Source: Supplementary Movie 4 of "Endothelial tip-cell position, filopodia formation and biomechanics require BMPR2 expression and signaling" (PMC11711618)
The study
The authors examine what the BMP type II receptor BMPR2 does in human endothelial cells and in zebrafish vessels, using genetic depletion, migration assays, 3D culture and traction force microscopy.

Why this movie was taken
It is part of a 3D sprouting assay, a culture model of new vessel formation. Endothelial cells (EA.hy926, a human umbilical vein-derived line) were coated onto round Cytodex 3 microcarrier beads, embedded in fibrin gel and covered with medium containing 20% serum and growth factors; no fibroblasts were added. Left panel, labelled BMPR2 wt: unmodified cells. Right panel, labelled BMPR2 +/-: cells with reduced BMPR2, made by CRISPR/Cas9. Each panel shows one cell-coated bead, called a spheroid. The images are transmitted light (brightfield), with no fluorescent marker; grey or pinkish background tint carries no stated meaning. The legend gives one image every 6 h for 64 h, but the file seems to hold more distinct frames than that, so the exact interval is unsure. No clock or scale bar is visible in the frames seen.

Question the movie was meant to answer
How do the cells on the bead and the area they cover change over time, and is this the same or different in the two genotypes?

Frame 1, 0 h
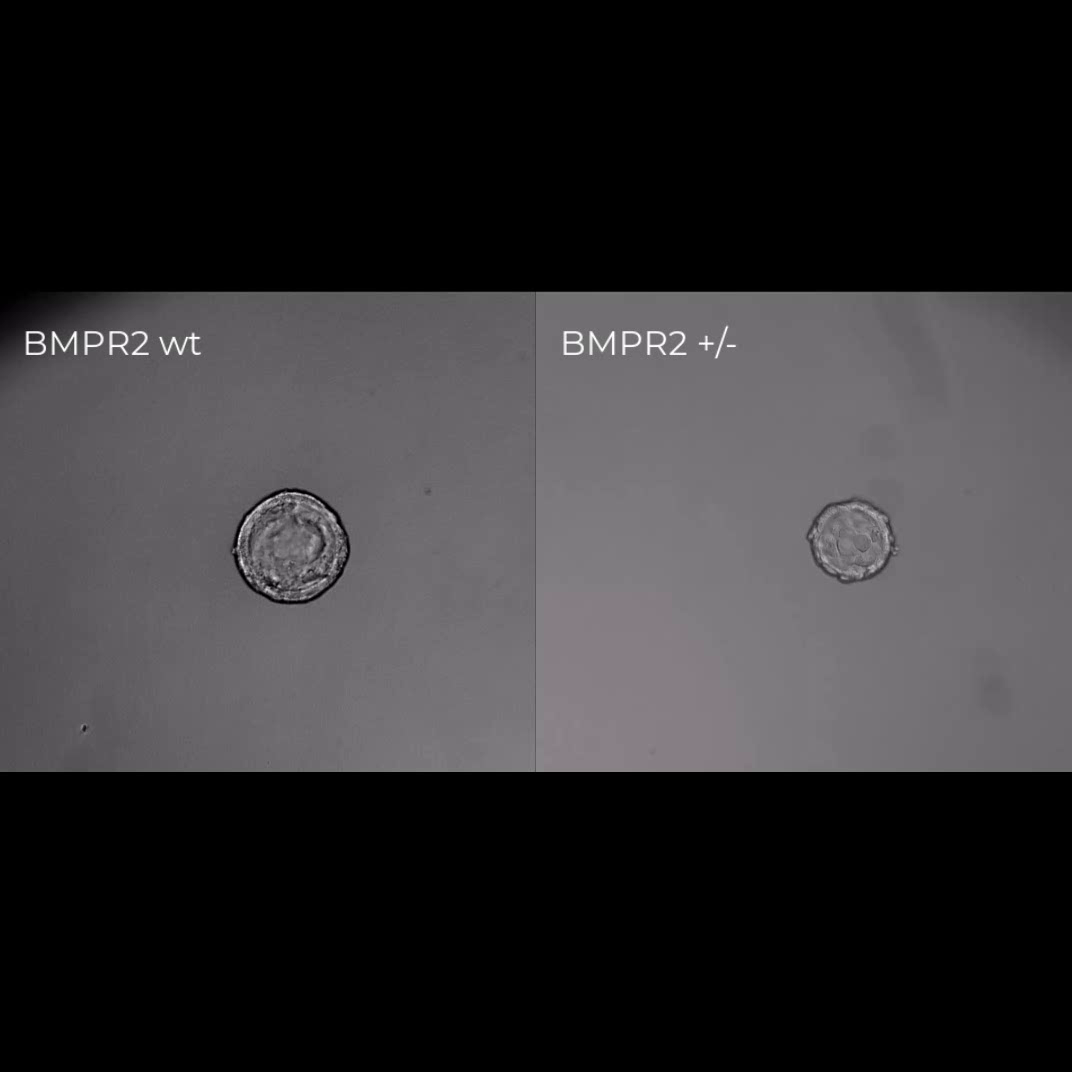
Endothelial cells here sit as a coat on a collagen-coated Cytodex 3 bead, a rigid ball they cannot enter, surrounded by fibrin, the clot-like matrix that new vessels invade in wounds. In such assays generally, serum and growth factors such as VEGF prompt some cells to leave the monolayer: they grip fibrin through integrins, pull with actomyosin, degrade it with proteases and lead followers that stay attached through VE-cadherin junctions. BMPR2 pairs with type I receptors such as ALK1 to signal through SMAD1/5, which in other endothelial work favours quiescence and barrier integrity; it also influences the cytoskeleton. The experiment asks whether reduced BMPR2 changes how cells leave the bead, and whether they do so as connected sprouts or more loosely.

At the start, both genotypes are still confined to their beads, with no sprout or detached cell in the nearby gel. The wild-type cells lie mostly flat, giving a nearly smooth rim with one small bump. The BMPR2 +/- cells make a more scalloped rim with several small bulges, probably rounder or less fully spread cells, though uneven seeding could explain this. The mutant's bead also looks smaller, so growth should be judged against each spheroid's own starting area.

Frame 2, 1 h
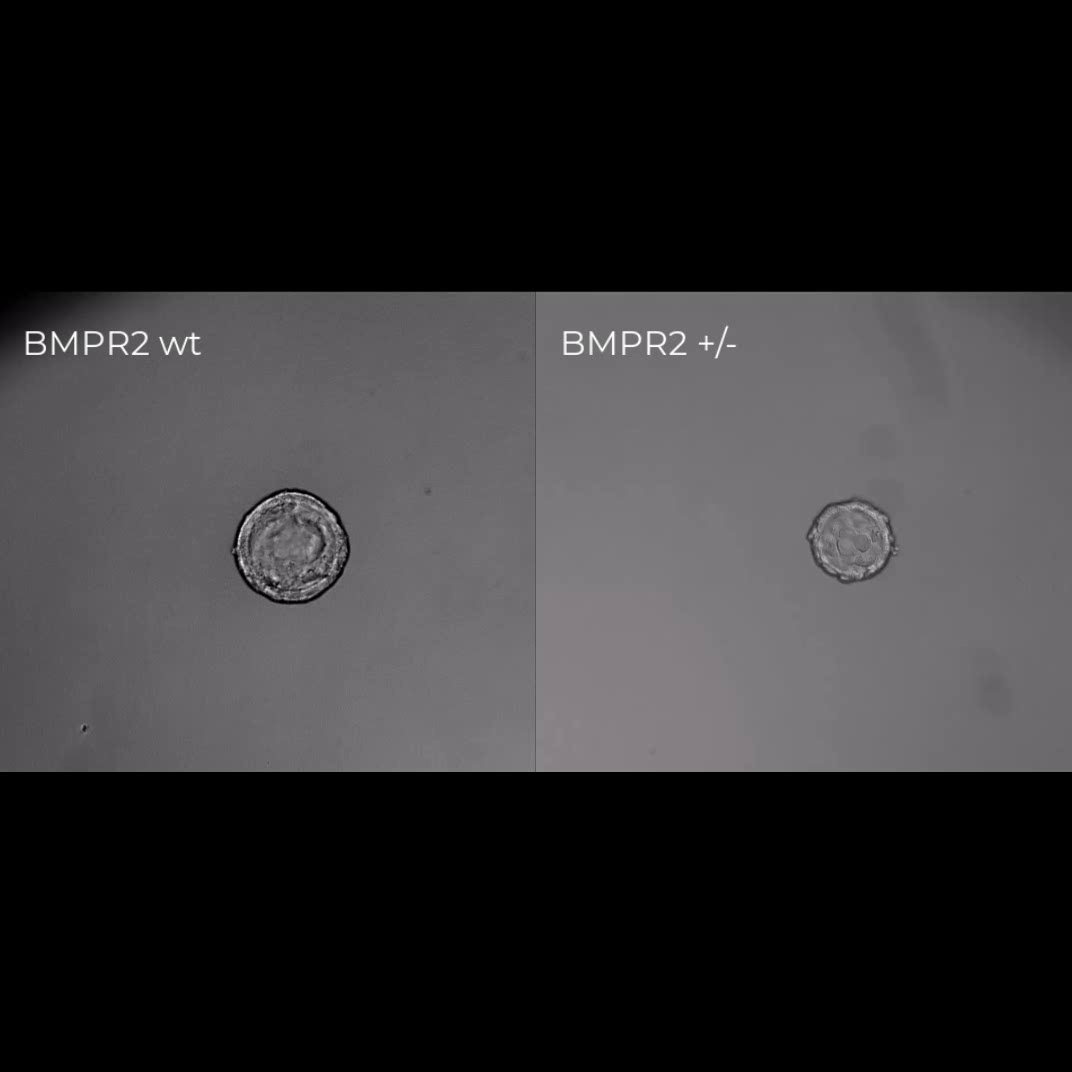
Neither spheroid has begun to invade: the wild-type cells keep their nearly smooth rim with its single bump, and the BMPR2 +/- cells keep the same small bulges in the same places, with no protrusion or detached cell in the fibrin. The cells may still be preparing to leave, since building fibrin adhesions and making proteases would not show in brightfield, but this interval gives no evidence for it.

The match is so close that it limits what can be concluded. Living endothelial cells usually ruffle and shift their edges within an hour, so unchanged outlines in both genotypes probably mean that the movie is repeating or blending a single early image, as the uncertain interval would allow. The lack of movement should therefore not be read as a measured lag before sprouting, nor the mutant's persistent bulges as stable protrusions.

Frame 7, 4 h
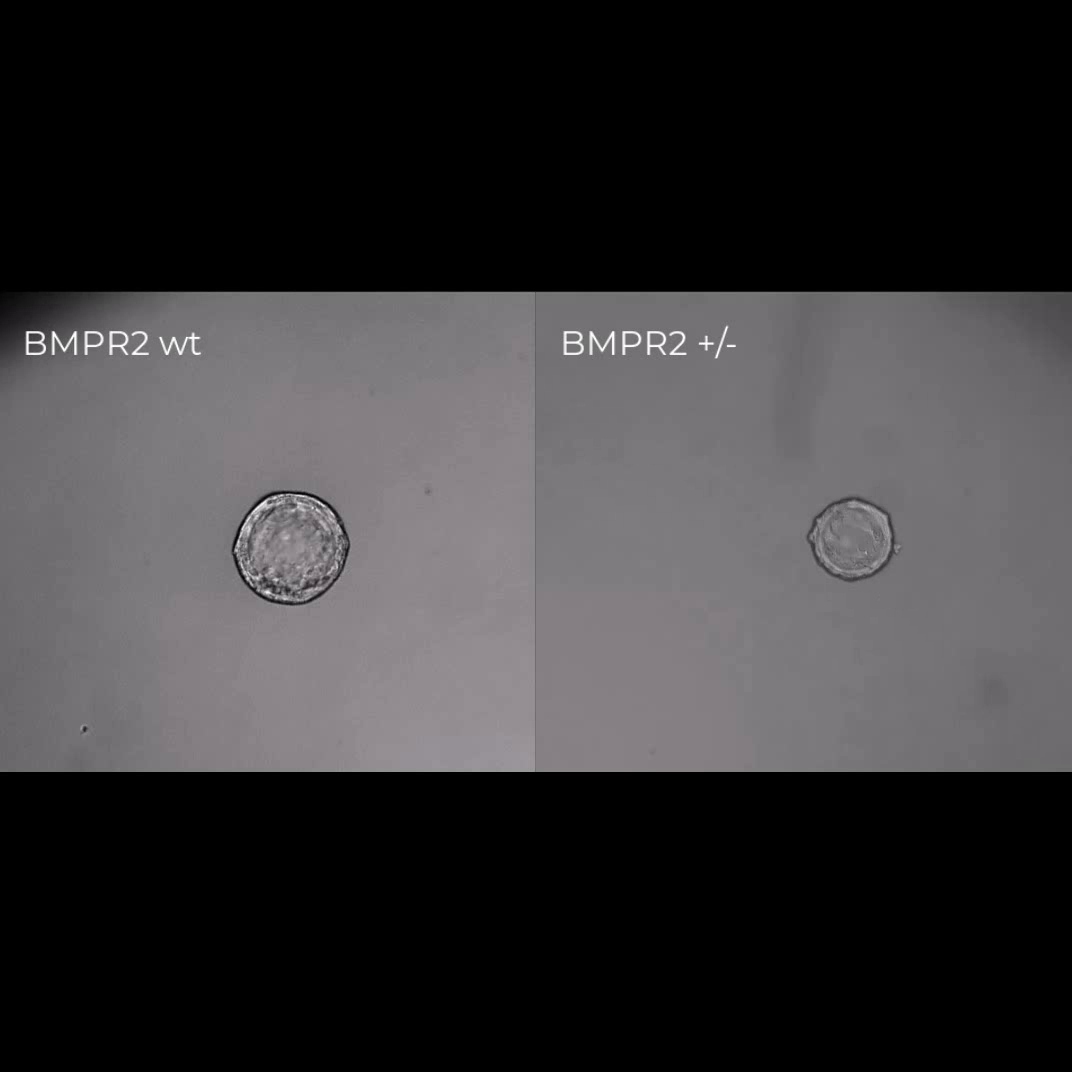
The endothelial cells are now rearranging on their beads but have not begun to invade. In the BMPR2 +/- coat, most of the small bulges have sunk into a smoother, slightly angular rim. This supports the earlier guess that they were rounded or incompletely spread cells rather than young sprouts. Such cells probably flatten as integrins grip the bead's collagen and actin pushes their edges outward. One small bump remains beside the rim, and brightfield cannot show whether it is a living cell or a shed fragment.

The wild-type cells also shift: the dark, fold-like arc over the bead gives way to a more even, granular texture, and the rim forms shallow corners on opposite sides. A change of focus could explain part of the new texture. The corners may be cells beginning to pull on fibrin, but neither extends into the gel.

Neither spheroid clearly covers more area, so there is no genotype difference in outgrowth yet.

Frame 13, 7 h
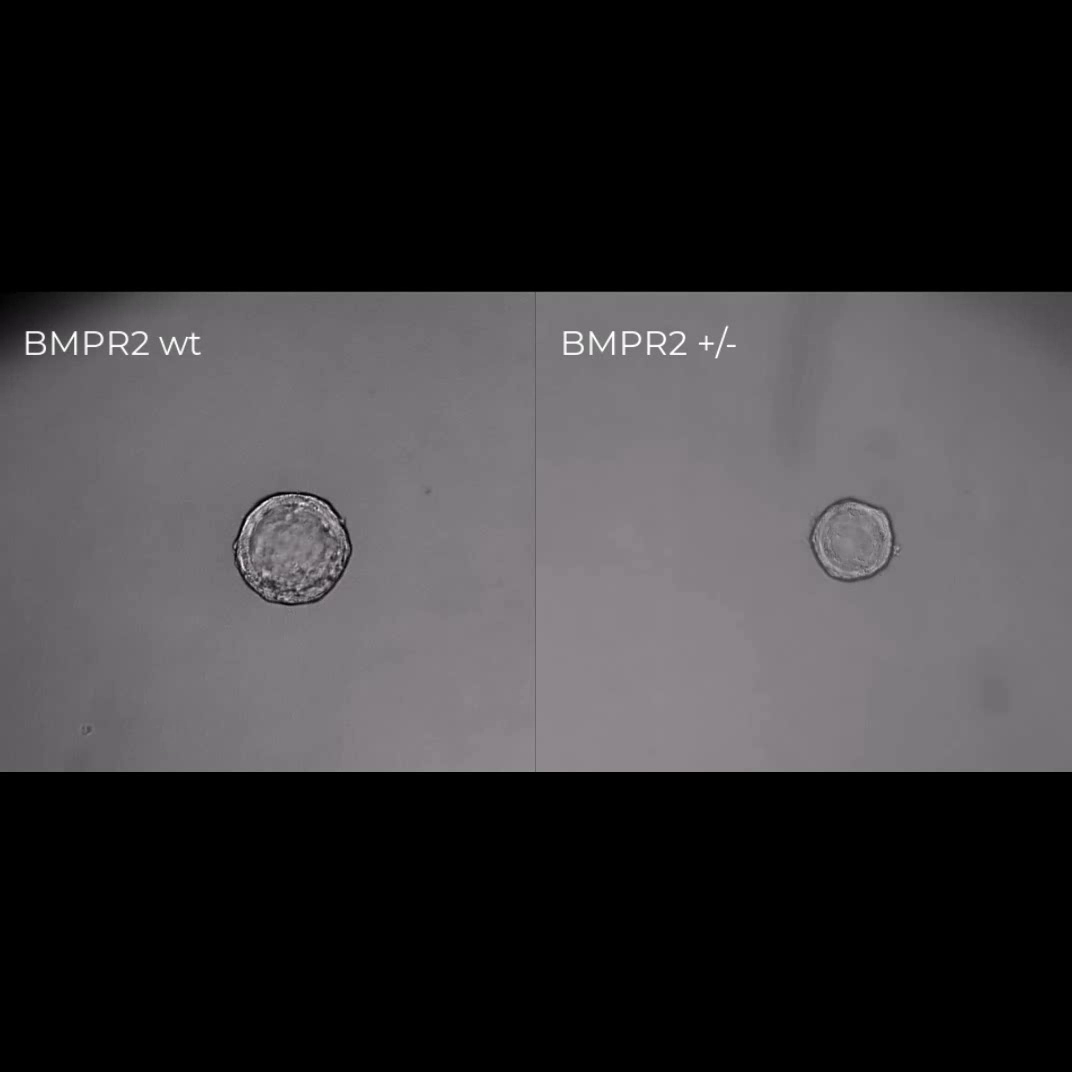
The endothelial cells keep reshaping within their coats, and neither genotype has entered the fibrin. The wild-type rim gains a tiny bump on its upper flank and flattens into short facets along its lower edge, while the corners seen earlier have not lengthened. This gives no support to the idea that those corners were starting sprouts. Cells spreading and pulling on their neighbours through junctional actomyosin could produce such facets, and the new bump may be a brief protrusion, a bleb or a rounding cell.

The BMPR2 +/- cells have settled further: the remaining bulge on the inner side has nearly merged into a polygonal rim, and the curved folds over the bead have faded into an even texture, though focus may contribute. This fits continued flattening of the coat. The small body beside the rim has stayed put, so it is more likely a fragment or inactive cell than a migrating one.

Covered area is essentially unchanged in both genotypes.

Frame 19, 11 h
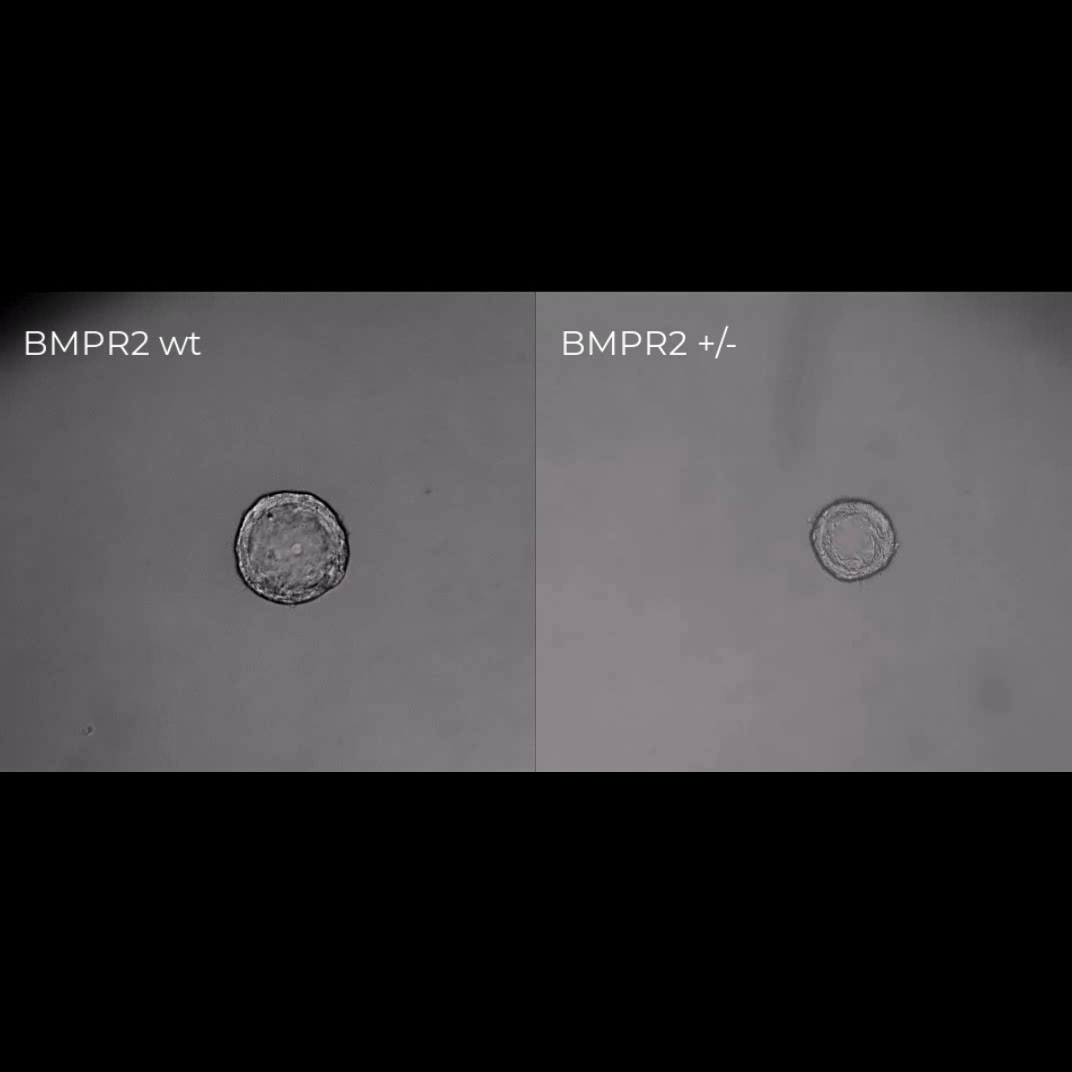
The first cell processes are now reaching into the fibrin, most clearly from the BMPR2 +/- coat. A hair-thin process extends from its lower rim for about half a bead radius, and a few much shorter hairs stand on the flank facing the wild-type panel. They are probably actin-filled filopodia testing the matrix through integrins; no cell body has followed. The coat itself has become rounder, with a coarser granular band inside, which could mean that cells are rearranging or thickening, although focus could produce much of it. The small body beside the rim is less distinct and has not moved into the gel.

The wild-type cells show at most a barely resolvable stub on the lower flank. Their upper-flank bump and opposite corners have nearly gone, leaving a rounder rim with a low bulge, so those shapes were temporary edge changes rather than sprout starts. A small round body now lies over the bead; it may be a cell rounding for division, a dying cell or debris.

The mutant therefore probes the gel at least as early as the wild type. An earlier start is possible, but the wild type's dark rim could hide short hairs. Covered area remains essentially unchanged in both genotypes.

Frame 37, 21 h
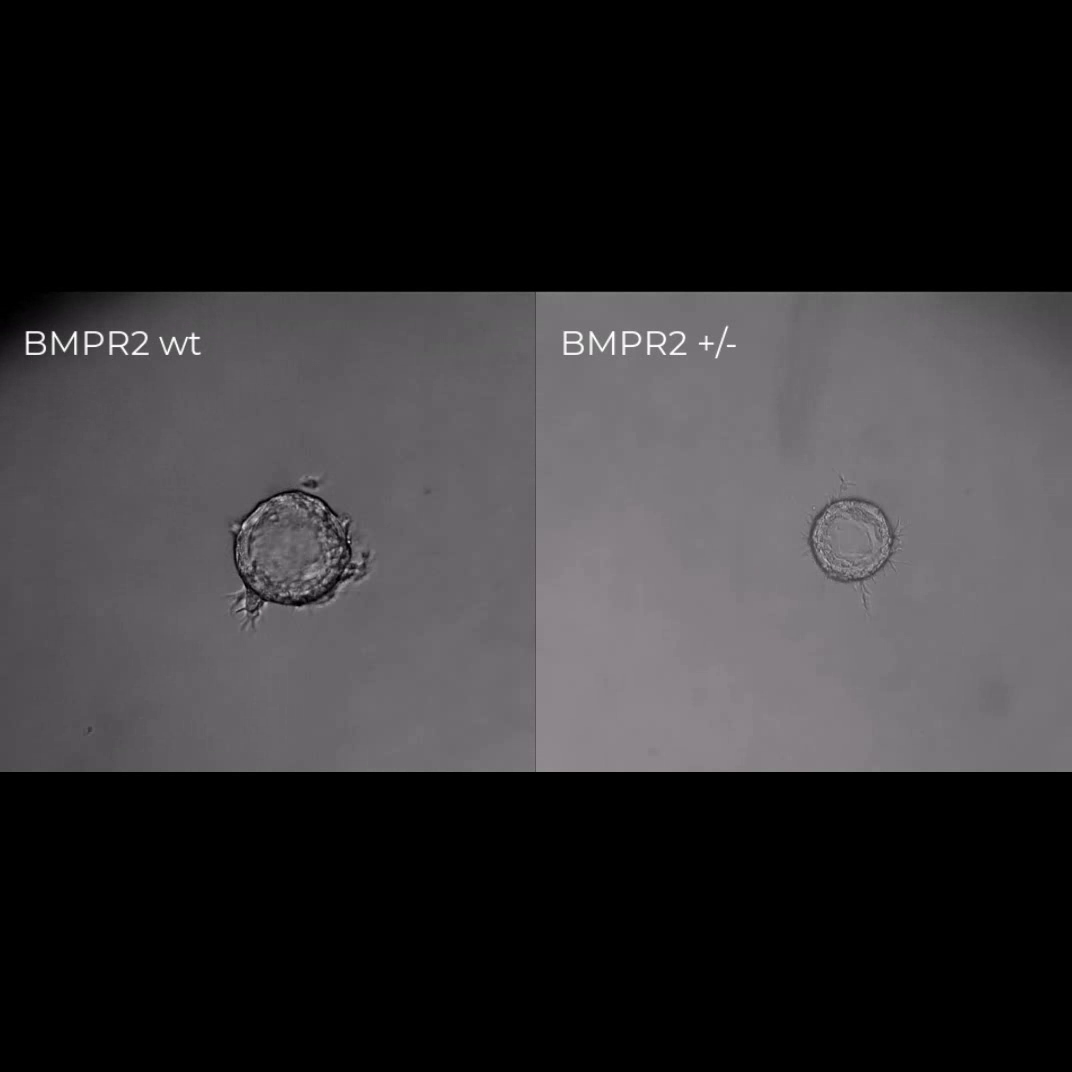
Endothelial cells of both genotypes are now invading the fibrin. The mutant's early process is longer by 14 h, and by then the wild-type coat has also sent two fine, forked processes from its lower flank. Actin-driven protrusions are probably gripping fibrin through integrins while proteases loosen it.

In the wild type, the first processes are followed by a thicker body that fans into several branched tips by 21 h, as a leading cell would if it were pulling itself out of the coat while still attached. A second, bulkier outgrowth has grown on the opposite flank since 18 h. A body lies just above the bead with no visible link; it may have detached or be joined out of focus.

The BMPR2 +/- cells extend mostly thin processes: a long one below, a branched one above and short hairs along the sides. Few cell bodies have clearly followed, although this panel's low contrast could hide them. Wild-type cells therefore cover more new area so far, but the mutant does not lag in reach: its longest process ends about 2.0 bead radii from the bead centre, against about 1.7 in the wild type. Making and extending a protrusion seems intact when BMPR2 is reduced.

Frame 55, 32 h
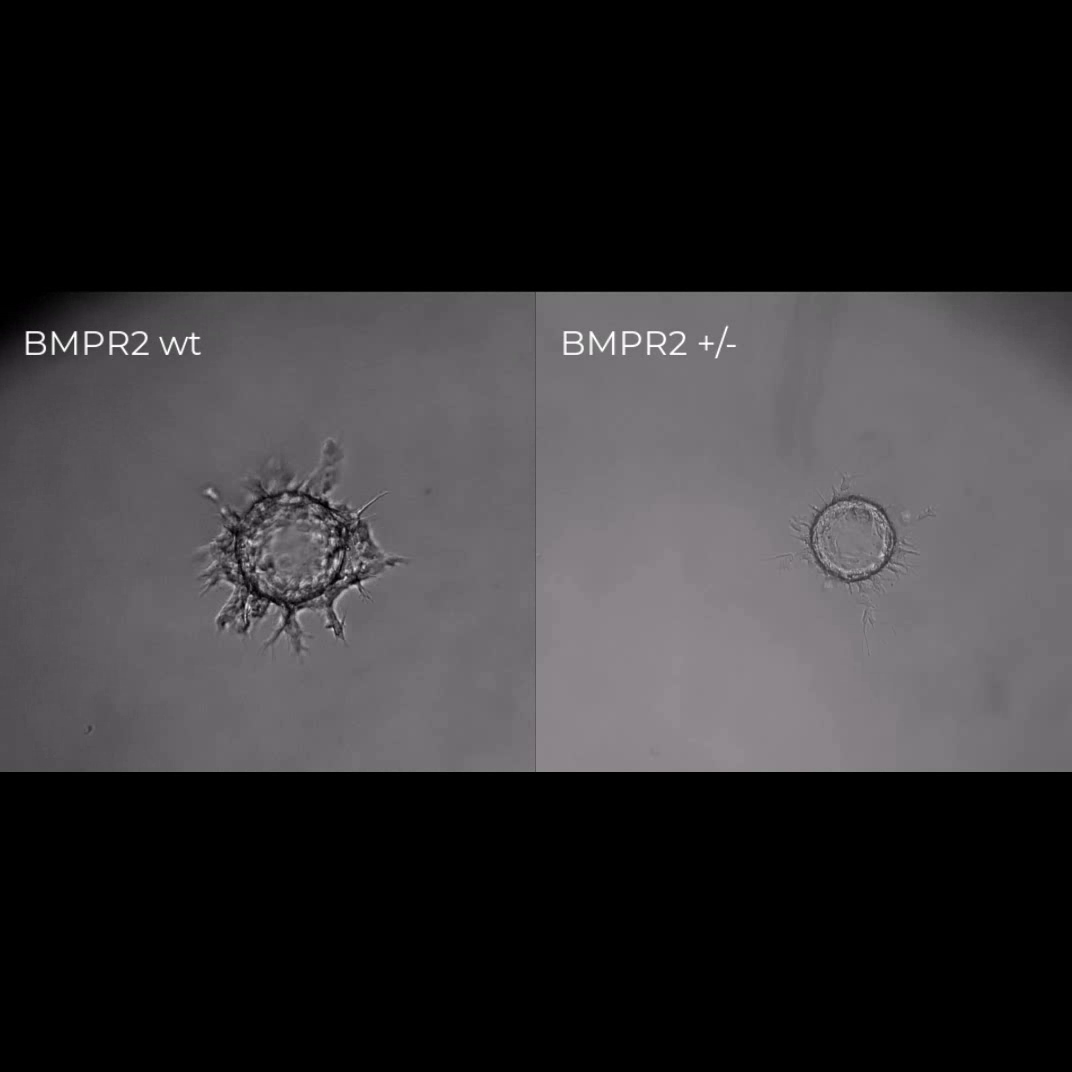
The wild-type coat has switched from a few outgrowths to invasion around nearly its whole circumference, with the largest single step between 25 and 28 h; by 32 h sprouts are mainly thickening. On the side away from the first sprout, neighbouring cells have merged into a broad wedge with a thin pointed tip, as expected if a leader grips fibrin while followers stay joined to it, probably through VE-cadherin. The loose body moved outward by 25 h, trailing a short tail toward the bead; a thick column now occupies that path. The cell may have been rejoined by a sprout, or its link was out of focus.

The BMPR2 +/- cells have added radial hair-like processes, and a few cells have probably left altogether. By 32 h a small branched body, a slender one with a long process and the body on the lowest process each lie in the gel with no clear link to the coat. The lowest process reaches about 2.8 bead radii from the bead centre, against about 2.1 for the longest wild-type sprouts. Protrusion and departure of single cells therefore seem intact, while few cells join them, so covered area grows little. Weaker coupling between neighbours would fit; in other work BMPR2-deficient cells of this line lose VE-cadherin from their junctions (PMC6927666). Low contrast and a single bead per genotype limit this.

